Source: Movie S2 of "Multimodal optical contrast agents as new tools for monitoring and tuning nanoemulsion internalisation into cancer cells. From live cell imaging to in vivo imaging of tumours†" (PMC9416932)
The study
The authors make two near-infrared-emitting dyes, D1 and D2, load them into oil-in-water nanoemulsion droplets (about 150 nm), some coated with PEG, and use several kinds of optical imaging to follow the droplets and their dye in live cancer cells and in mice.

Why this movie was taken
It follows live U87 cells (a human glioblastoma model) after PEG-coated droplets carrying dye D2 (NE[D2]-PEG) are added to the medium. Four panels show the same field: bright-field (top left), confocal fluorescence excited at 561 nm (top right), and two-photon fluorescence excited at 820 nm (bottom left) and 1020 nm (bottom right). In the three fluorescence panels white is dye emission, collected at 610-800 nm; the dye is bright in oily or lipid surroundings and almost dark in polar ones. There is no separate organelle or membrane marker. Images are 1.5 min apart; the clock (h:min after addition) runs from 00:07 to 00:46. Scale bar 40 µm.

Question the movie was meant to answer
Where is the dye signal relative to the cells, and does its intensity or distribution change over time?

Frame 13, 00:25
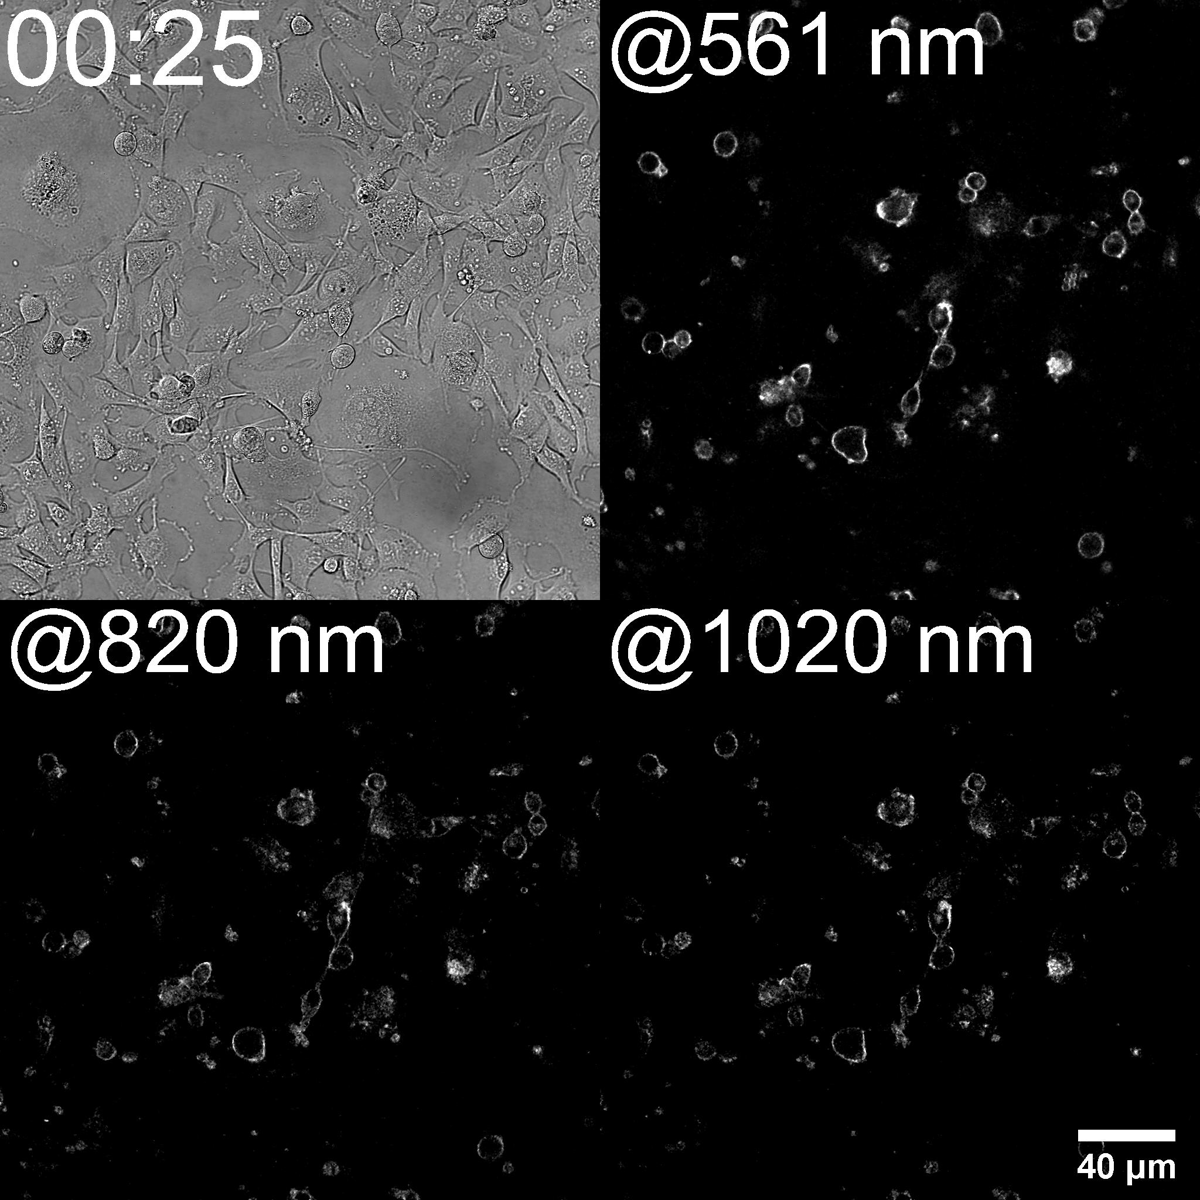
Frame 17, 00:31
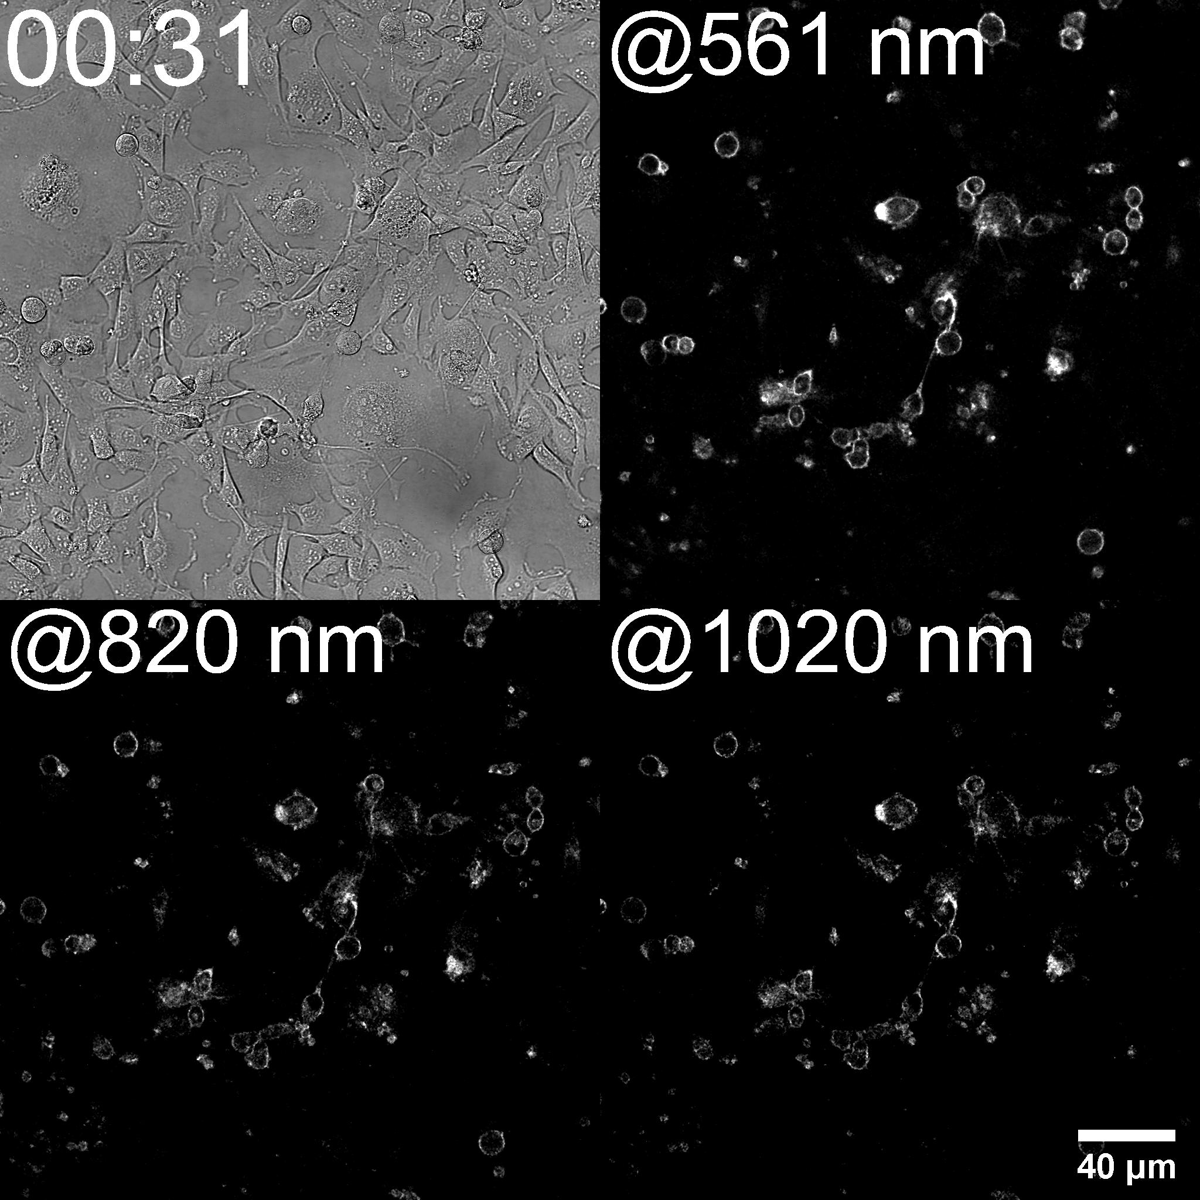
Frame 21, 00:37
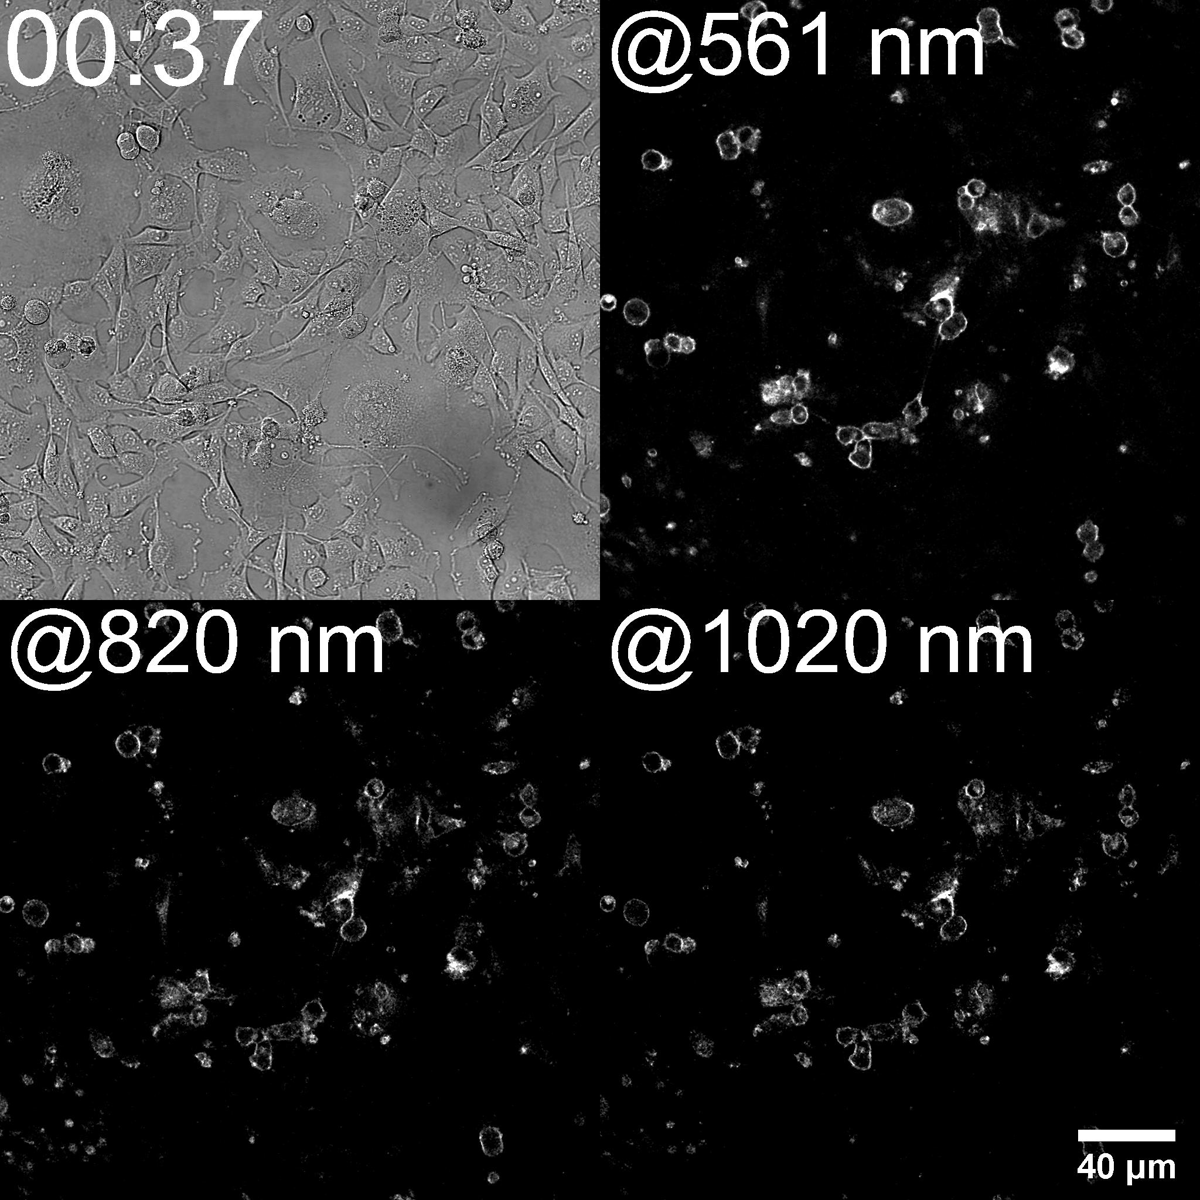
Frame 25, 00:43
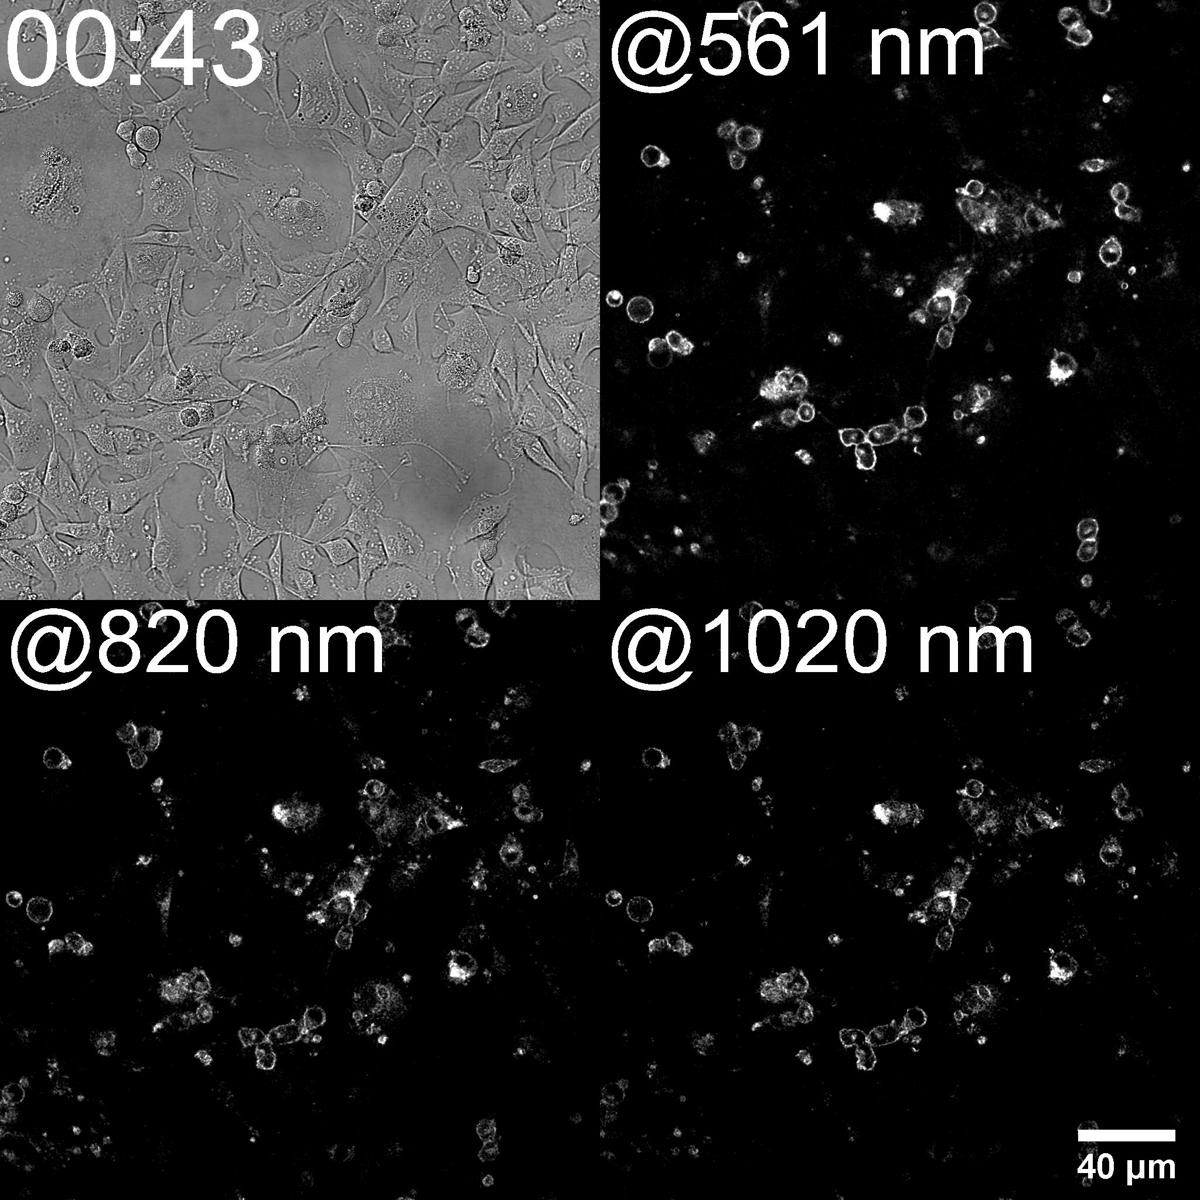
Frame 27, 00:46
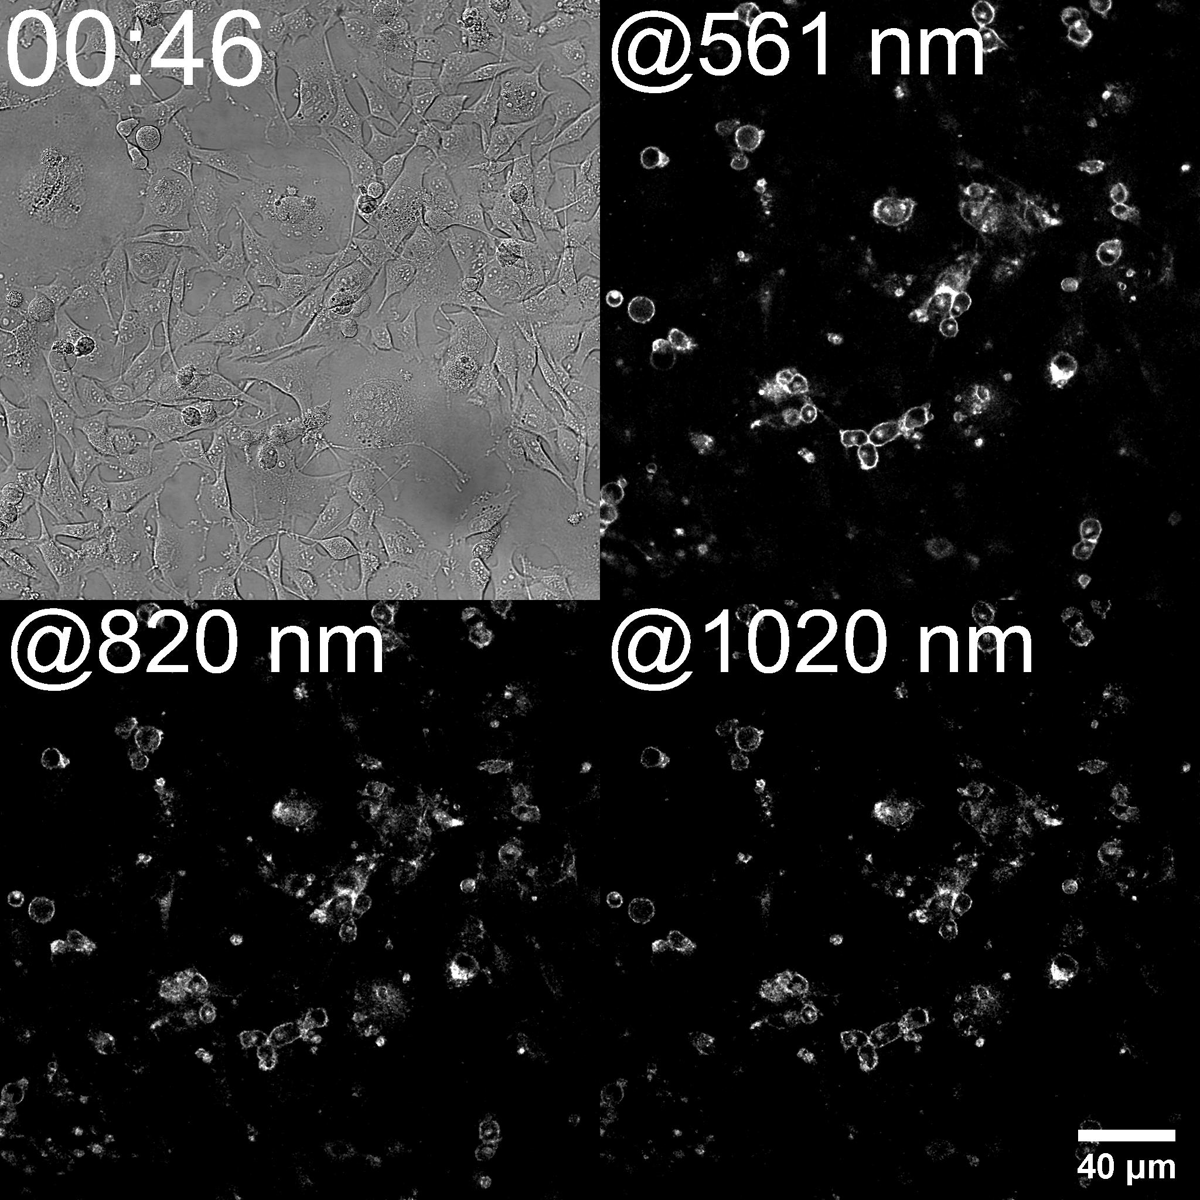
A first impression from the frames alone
A compact internal D2 spot appears around or after division, while still-rounded cells stay dark inside. Seen: the largest cell, the lower-right cell and the central cell keep dark interiors while round, although their rims carry dye. After they split, each daughter gains one compact spot that recurs between frames. The left-margin cell, still round and undivided at 46 min, stays dim inside. Known: membrane recycling falls in mitosis and recovers around cytokinesis, and recycling endosomes and Golgi re-cluster near the nucleus on exit. Inference: mitotic exit may act as a switch that carries surface dye inward and gathers it in one place, so dye entry would depend on cell-cycle stage rather than only on exposure time. Counter-evidence: the upper cell of the central chain shows an internal spot from about 26-31 min without a visible division here, so division is not the only route.

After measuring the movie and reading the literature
Dye often gathers in one spot after division
In one movie of cancer cells, 8 of 10 newly formed daughter cells came to show one compact dye spot inside within roughly 3 to 10 minutes of splitting, but 2 of 4 cells that did not divide also showed one, so division is not shown to be the cause.

The tests that would settle this claim cannot be run here: there are no z-stacks, no organelle marker and no arrested cells, and the single sister movie does not repeat it. What can be said is descriptive.

Eight of 10 daughter bodies, from four of five divisions, come to show one compact dye spot. Five pass the automatic measure; three are scored by eye. The largest rounded cell splits three ways at frames 13-15, the lower-right cell at 20-21 and the central cell at 21-22; a small left cell probably divides near 10-12. Before splitting, interior peaks are at most 0.10 of rim brightness above the interior. Afterwards they reach 1.06 in the left body of the three, 1.22 and 1.32 in the lower-right pair, 1.60 in the lower central daughter and 0.99 in the small left cell. Spots recur in the two-photon panels and drift is negligible.

Several measurements go against a rule. The upper-left division yields no durable spot in either daughter, though only about 8 minutes remain. Two of four undivided cells have spots, one from frame 10. A pair already separated at frame 6 does not keep compact spots. Interiors of round cells brighten with time. In the sister movie, two cells are loaded with dye while still round. Only two round controls match the daughters in exposure; neither shows a spot, but their mitotic state is unknown and the measure is insensitive.

The likeliest reading, at about 45%, is that dye enters by ordinary membrane traffic and its compartments gather beside the new nucleus at the end of division. Exposure time alone and a change of focal plane are serious rivals. Cause, compartment and any change in entry are untested. Recycling arrest in mitosis with recovery before abscission is known, and some entry routes persist in mitosis, so this is at most a new case of a known kind.

The source paper prints the end state. The D1 column of Fig. 9 shows this field with the same spots and the passages read do not comment on them. Its SHG panel shows no clear signal there. Figs 8 and 9 pair this field with D1, while the clock and methods say D2, so the finding's 'D2' is unsafe. Figs 7, 11 and S8-S11 were not viewed.

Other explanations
1. Exposure time alone, division incidental: about 30%. For: spots in 2 of 4 undivided cells; panel mean rises from 1.47 to 9.64; most splits fall in the later half. Against: two late round cells without spots; four divisions change within a few frames.
2. Focus/geometry: a pre-existing cluster comes into the single plane as daughters shrink or settle. About 20%. For: no z-stack; cells move in and out of focus; interior median jumps at splitting. Against: several spots strengthen over frames while outlines stay sharp.
3. Surface fold, midbody or contact: about 5%. For: some spots lie near the junction, and three daughters' spots could not be separated from the rim by the measure. Against: lower-right, lower central and small-left spots are clear of the rim.
4. Noise, drift or display saturation: not supported.

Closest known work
Nearest opened: PMC2198941 (passages), which restates Boucrot & Kirchhausen 2007 (not opened): recycling falls from prophase, internalised membrane collects in endosomes, recycling recovers before abscission. Same timing logic; no nanoemulsion dye and no single spot described in those passages.
PMC5601673 (passages): transferrin uptake nearly shut down in mitotic cells, cholera-toxin B uptake maintained or slightly raised; differs in not following single cells through exit with a dye in the passages read. The maintained route weakens any claim of a full entry switch.
PMC8933627, PMC13475681, PMC7808676 (abstracts only): Rab11 endosomes at the mother centriole in pre-abscission; recycling endosomes partitioned in neuroblastoma division; mitotic storage of receptors.
Left as new: only the description of a spot appearing after 4 of 5 divisions with this droplet-borne dye in one movie.

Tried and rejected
Filled-outline segmentation merged touching cells. A first interior-peak measure picked up rim edge, giving values up to 0.65 in the round largest cell, and was dropped. The stricter measure misses some spots visible by eye, so its 'none' is not evidence of absence, in daughters or in round controls. SHG as a test of the spots: no clear signal, weak and displaced. Sister movie as a repeat: negative.

